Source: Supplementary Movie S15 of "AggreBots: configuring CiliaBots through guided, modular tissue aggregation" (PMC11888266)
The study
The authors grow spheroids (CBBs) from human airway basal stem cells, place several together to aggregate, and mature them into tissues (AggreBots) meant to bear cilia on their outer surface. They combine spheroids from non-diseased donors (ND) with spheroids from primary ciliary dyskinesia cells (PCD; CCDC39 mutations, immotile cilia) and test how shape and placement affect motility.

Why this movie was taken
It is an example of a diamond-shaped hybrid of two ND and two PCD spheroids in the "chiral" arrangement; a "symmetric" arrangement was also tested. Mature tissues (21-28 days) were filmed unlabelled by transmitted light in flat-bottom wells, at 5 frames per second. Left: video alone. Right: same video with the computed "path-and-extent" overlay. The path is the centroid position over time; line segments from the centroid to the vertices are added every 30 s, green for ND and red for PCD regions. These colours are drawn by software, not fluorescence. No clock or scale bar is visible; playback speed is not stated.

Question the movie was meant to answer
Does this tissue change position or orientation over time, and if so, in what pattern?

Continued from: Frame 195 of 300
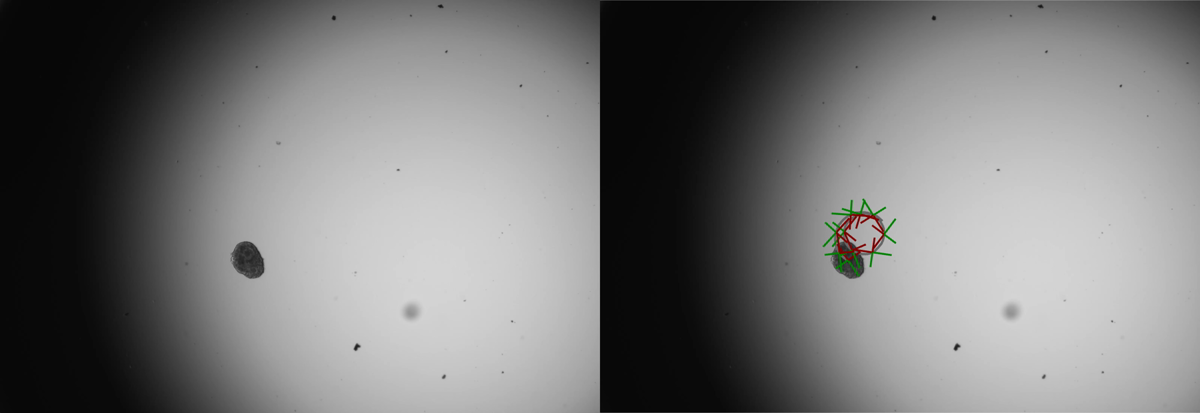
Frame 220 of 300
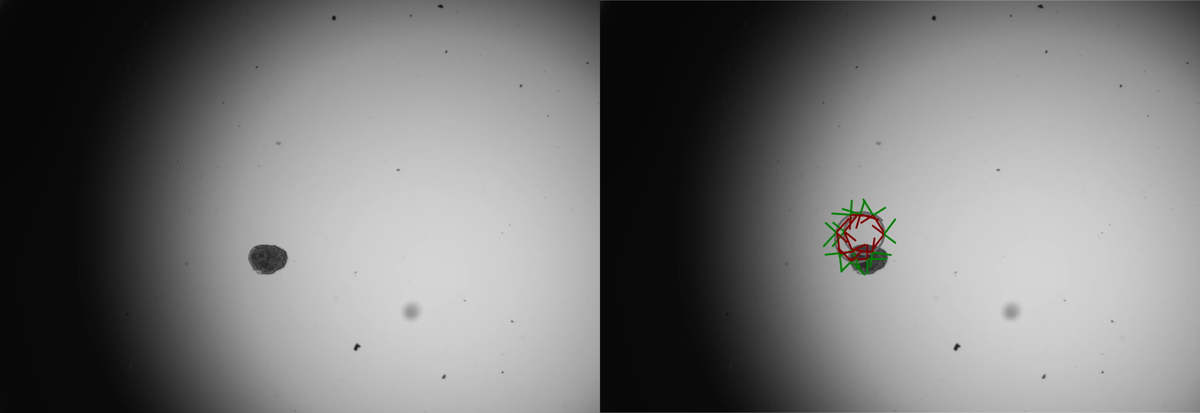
The tissue keeps circling with the ND end leading, about three-quarters through its second lap, but it advances unevenly. It moves about half a body length and turns nearly 60 degrees counterclockwise, so the local loop tightens back towards one body length across, suggesting that the earlier relative loss of torque has recovered. It remains slightly outside the first track.

The tissue hesitates at the start and creeps until about frame 200, then swims at roughly nine-tenths of its first-lap speed. At frames 214-216 translation and rotation stop completely together, and it then restarts at once at nearly full speed. The slowing I described last time therefore looks intermittent rather than a steady weakening of ND cilia. At this scale viscous drag should stop a body almost at once, so brief sticking of mucus or the fringe to the well floor could produce such halts. The tissue does not jump forward afterwards, so these are not gaps in recording, but repeated frames could still mimic them.

The travel direction stays 35-40 degrees to the PCD side of the long axis, so the interruptions have not redirected the propulsion.

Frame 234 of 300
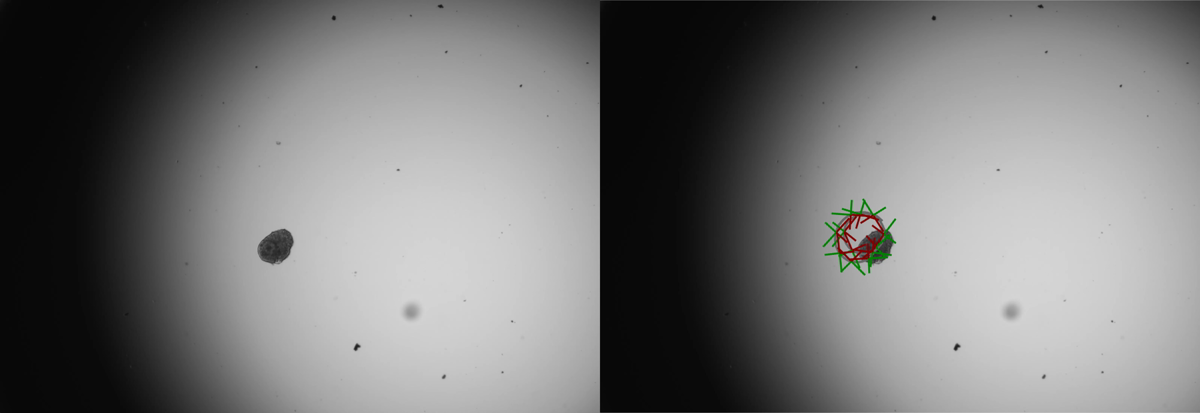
The tissue is swimming steadily again. It advances about 0.4 body lengths while turning roughly 40-45 degrees counterclockwise, close to its first-lap speed and turning rate, with none of the brief halts seen last time. This recovery argues against progressive fatigue of the ND cilia and fits temporary interruptions better, such as mucus catching on the well floor and then releasing. No tether is visible, however, and uneven frame timing remains possible.

The local loop is again about one body length across, so torque has recovered relative to thrust. The ND end still leads, with a slip of roughly 30-35 degrees toward the PCD flank, so the force pattern seems to have come through the slow phase with its direction intact.

The centroid no longer lies clearly outside the first track. The second lap may therefore be a partly displaced circle rather than one wider throughout, as a temporary loss of turning would produce.

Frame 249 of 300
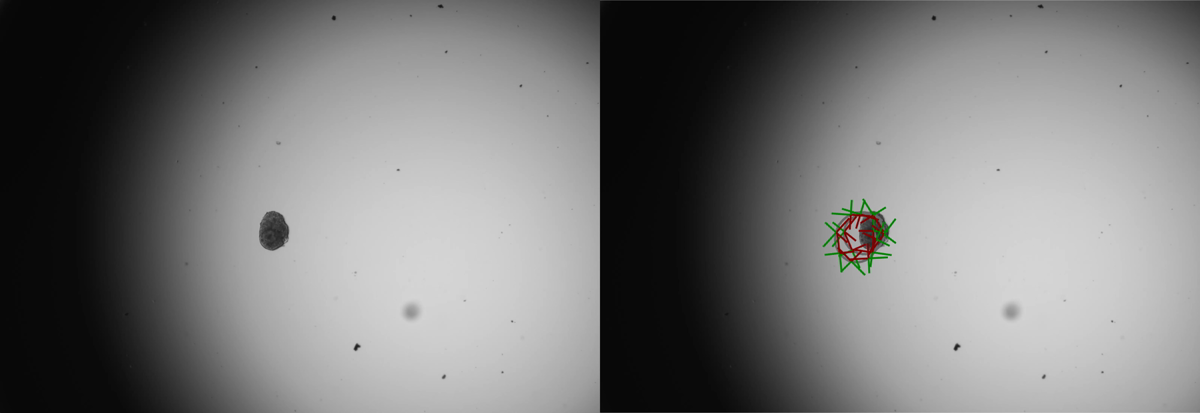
The tissue has now turned through about a second full revolution by my summed estimates, so its off-centre propulsion has come through the slow phase and still drives regular circling. It advances about 0.4 body lengths and turns another 45 degrees counterclockwise, without halts, at close to first-lap speed. Its centroid now lies about a quarter of a body length inside the first track on this side, having lain as far outside it on the opposite side: the second loop is only a little wider than the first but has been displaced.

This second turn took roughly 20-25% more frames than the first. Since steady motion has returned, most of that delay probably belongs to the earlier slow, uneven phase. Sustained recovery fits a reversible hindrance, such as mucus catching and releasing, better than failing ND cilia, although a temporary drop in beating remains possible.

The ND end leads, with the PCD flank inside the loop and a slip of about 35 degrees toward it; the fringe remains on the outer, trailing side. The same body-fixed force pattern therefore appears to be steering, although this repeat still cannot separate genotype layout from ciliary alignment.

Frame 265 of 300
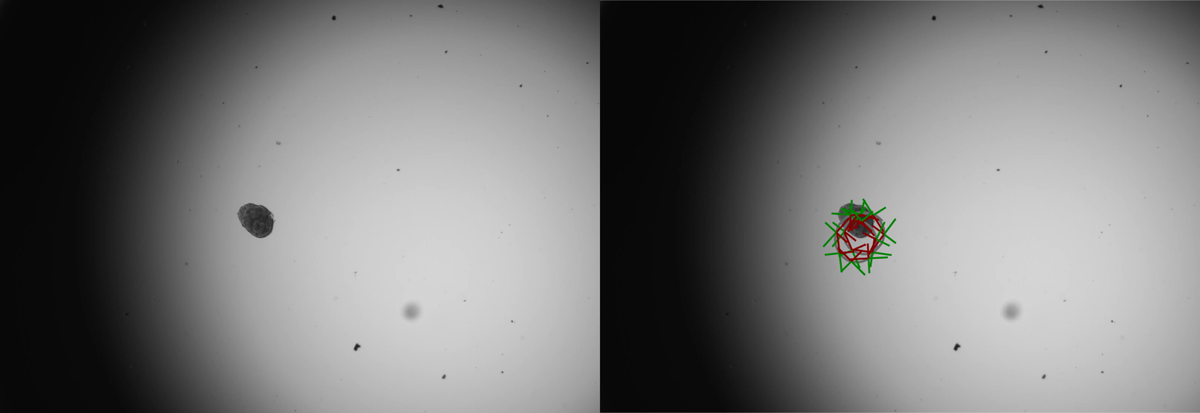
The tissue is entering a third lap with its self-propulsion intact. It advances about half a body length and turns roughly 50 degrees counterclockwise, without halts. Turning remains near its first-lap rate, while translation is about 15% faster, so the local arc is slightly broader, about 1.2 body lengths across. Similar broadening in lap two later reversed, so small, recoverable shifts between thrust and torque may be part of normal steering. Uneven output among ND cilia or changing drag near the floor could cause them; neither is visible.

The ND end leads, the slip toward the PCD flank stays near 30-35 degrees, and the fringe remains on the outer flank. A shallow indentation on that flank, possibly a fusion seam, shows again as it did at this heading in both earlier laps. It therefore probably depends on how the tissue is lit or viewed at this heading, not on a new tilt or change of shape. The main internal features stay in view, so no large roll has occurred.

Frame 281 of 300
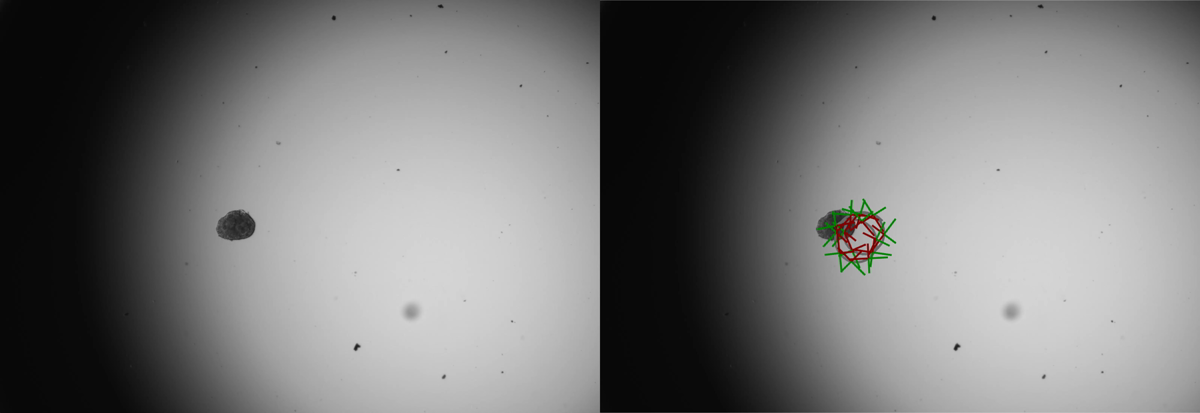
The tissue carries on into its third lap without halting, swimming a little over 0.5 body lengths while turning another 50 degrees counterclockwise. The local arc is about 1.3 body lengths across, and the centroid lies almost a quarter of a body length outside the first circle, close to the outer edge of lap two. The broadening has now lasted two intervals.

It differs from lap two, where turning lagged: here the body turns at its normal rate but swims about a fifth faster than in lap one. Extra net thrust from ND cilia is one explanation; a weak flow adding to the swimming is another, since it could carry the body without altering its rotation. The faint particle that drifted through the medium earlier shows that such flow exists, at least some distance from the tissue, whereas specks resting on the floor would not report it.

The ND end still leads, slipping 30-35 degrees toward the PCD flank, and the fringe remains on the outer, trailing side. The internal rounded features turn with the body, so steering posture appears unchanged and there is still no sign of ciliary fatigue.

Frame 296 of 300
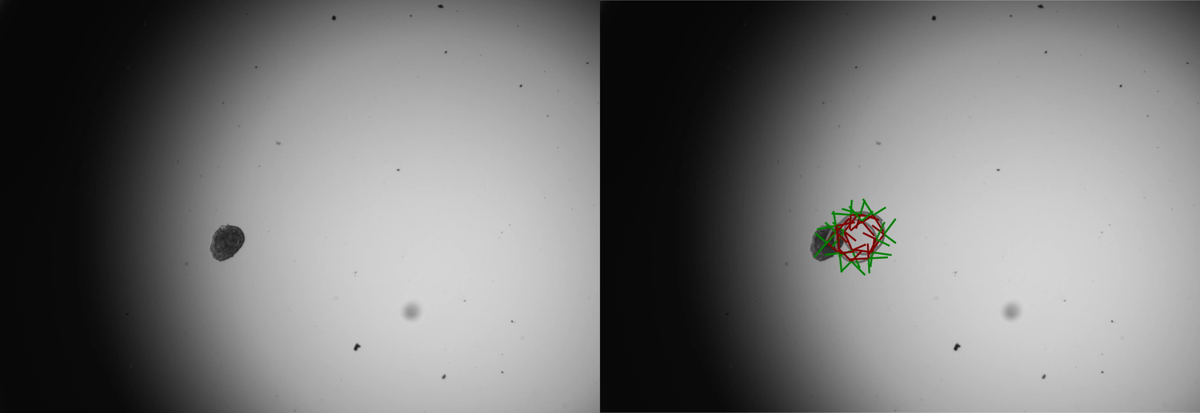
The tissue ends as it began, circling counterclockwise under what is probably its own ciliary drive. It swims nearly 0.5 body lengths and turns about 40 degrees without halting, bringing the total to about 2.4 revolutions with no reversal or lasting stall. The ND end still leads, with about 30 degrees of slip toward the inward-facing PCD flank.

The arc is now almost 1.4 body lengths across, the third broad interval in a row, and the centroid lies nearly half a body length outside the first circle and about 0.2 outside the second. Translation is still faster than in lap one and turning has slipped to slightly below its first-lap rate, as it did at this heading in lap two. A changed thrust balance among ND cilia or a weak local flow remains possible.

The answer to the movie's question is therefore yes: position and heading change together in a repeated, slightly wandering loop. This fits a body-fixed, off-centre force sustained by ND cilia, but one tissue with unresolved cilia cannot show that the chiral layout, rather than ciliary alignment or shape, sets the handedness.

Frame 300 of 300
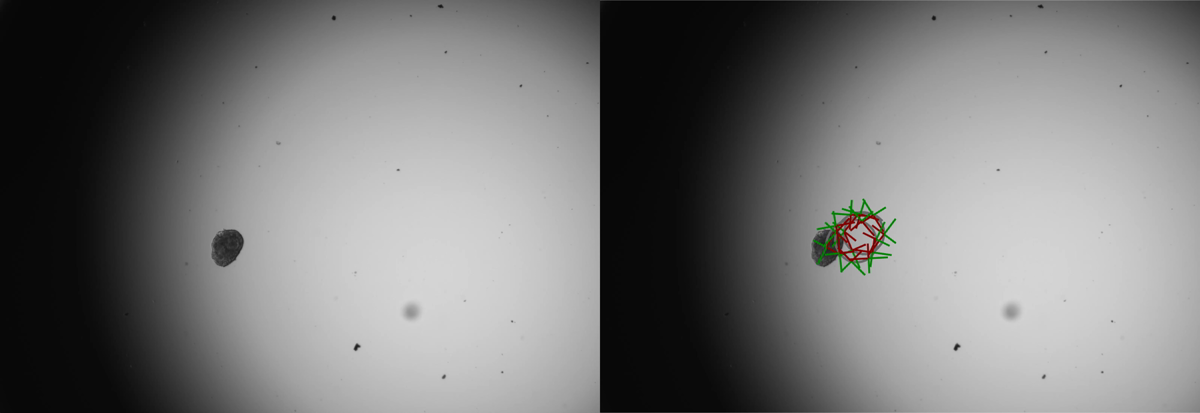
The tissue is still under way when the recording ends: in this brief last interval it swims a little over 0.1 body lengths and turns roughly 10 degrees counterclockwise, in small, even steps. Both rates match the preceding stretch within error, so the propulsive force and torque, probably from ND cilia, have neither faded nor changed direction. The ND end still leads obliquely and the fringe stays on the outer flank.

The interval is too short to show whether the wider third arc would tighten again, as the second did, or keep drifting outward. The third lap therefore remains open, and the evidence for stable circling rests on the two earlier revolutions. What sets the handedness also stays unresolved; that would need several chiral tissues, their mirror images and symmetric hybrids, ideally with the cilia or surrounding flow imaged directly.

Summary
Multiciliated cells on an airway tissue can push fluid and so propel the tissue itself. In this hybrid, ND regions probably supply the drive, while PCD regions, lacking functional CCDC39, should contribute little thrust: in patients such cilia are stiff and ineffective (PMC11274998). Cilia are not resolved and no clock is shown. If the overlay markers, which appear every 20 frames, are 30 s apart, the movie spans about seven and a half minutes.

From frame 1 the rounded, nearly rigid tissue swam counterclockwise, ND end leading obliquely and PCD flank facing inward. It closed one loop, about one body length across, by frame 112, in just under three minutes. It began retracing that loop (frame 126), then turned less for its speed and moved outside it (143-173). It halted briefly at frames 179-180, crept until about frame 200, halted again at 214-216, then recovered. A second revolution, about 20-25% longer, ended near frame 250. The third arc was broader and still open at frame 300, when the tissue lay about half a body length outside the first circle and a quarter outside the second.

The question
Yes. The tissue changes both position and orientation, circling counterclockwise for about 2.4 revolutions. The movie answers this clearly: frames 1-112 show position and heading recovering together, frames 112-250 show a second, displaced loop, and frames 250-300 show a wider arc. Travel direction turned with the body throughout, which favours self-propulsion over drift. The medium was not still, since a faint particle glided several body lengths one way, but the tissue closed its first loop almost exactly and so was not simply carried along. A small local swirl is not fully excluded.

Why it circles this way is only partly answered. In the companion movies a PCD-only spheroid does not move, so functional cilia are probably needed. But an all-ND four-spheroid tissue (Movie S14) also circles counterclockwise, about twice as fast in body lengths and on loops about three to four body lengths across. Circling therefore does not require the chiral layout; PCD regions may slow the tissue and tighten its path, although these are single tissues. Symmetric and mirror-image hybrids are needed.

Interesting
1. The tissue travels about 35 degrees (30-39) to the PCD side of its long axis throughout. The all-ND tissue in Movie S14 travels at a similar angle to its long axis, so the slip need not come from the genotype layout; shape, ciliary alignment or wall drag may cause it. I am confident of the slip, not its cause. Map flow with tracer beads and ciliary beating with high-speed imaging, in several tissues of each layout.

2. Translation and rotation slow together, stop completely for two or three frames, and recover (179-216). Mucus may have caught on the floor; all cilia stopping at once is less likely. No jump follows a halt, so frames were not lost, but repeated frames could mimic it. The all-ND tissue shows no such halts. Confidence in the slow phase is high, in its cause low. Check timestamps, film from the side, remove mucus and measure beat frequency.

3. Loops do not stay in place: their centres shift by about 0.2 body lengths from lap to lap, and the third arc is wider. Fluctuating thrust relative to torque, or the weak flow that moves the particles, could shift them. The displacement is certain, its cause is not. Record longer with suspended beads at the tissue's height, and rotate the well to see whether drift follows the well or the tissue.

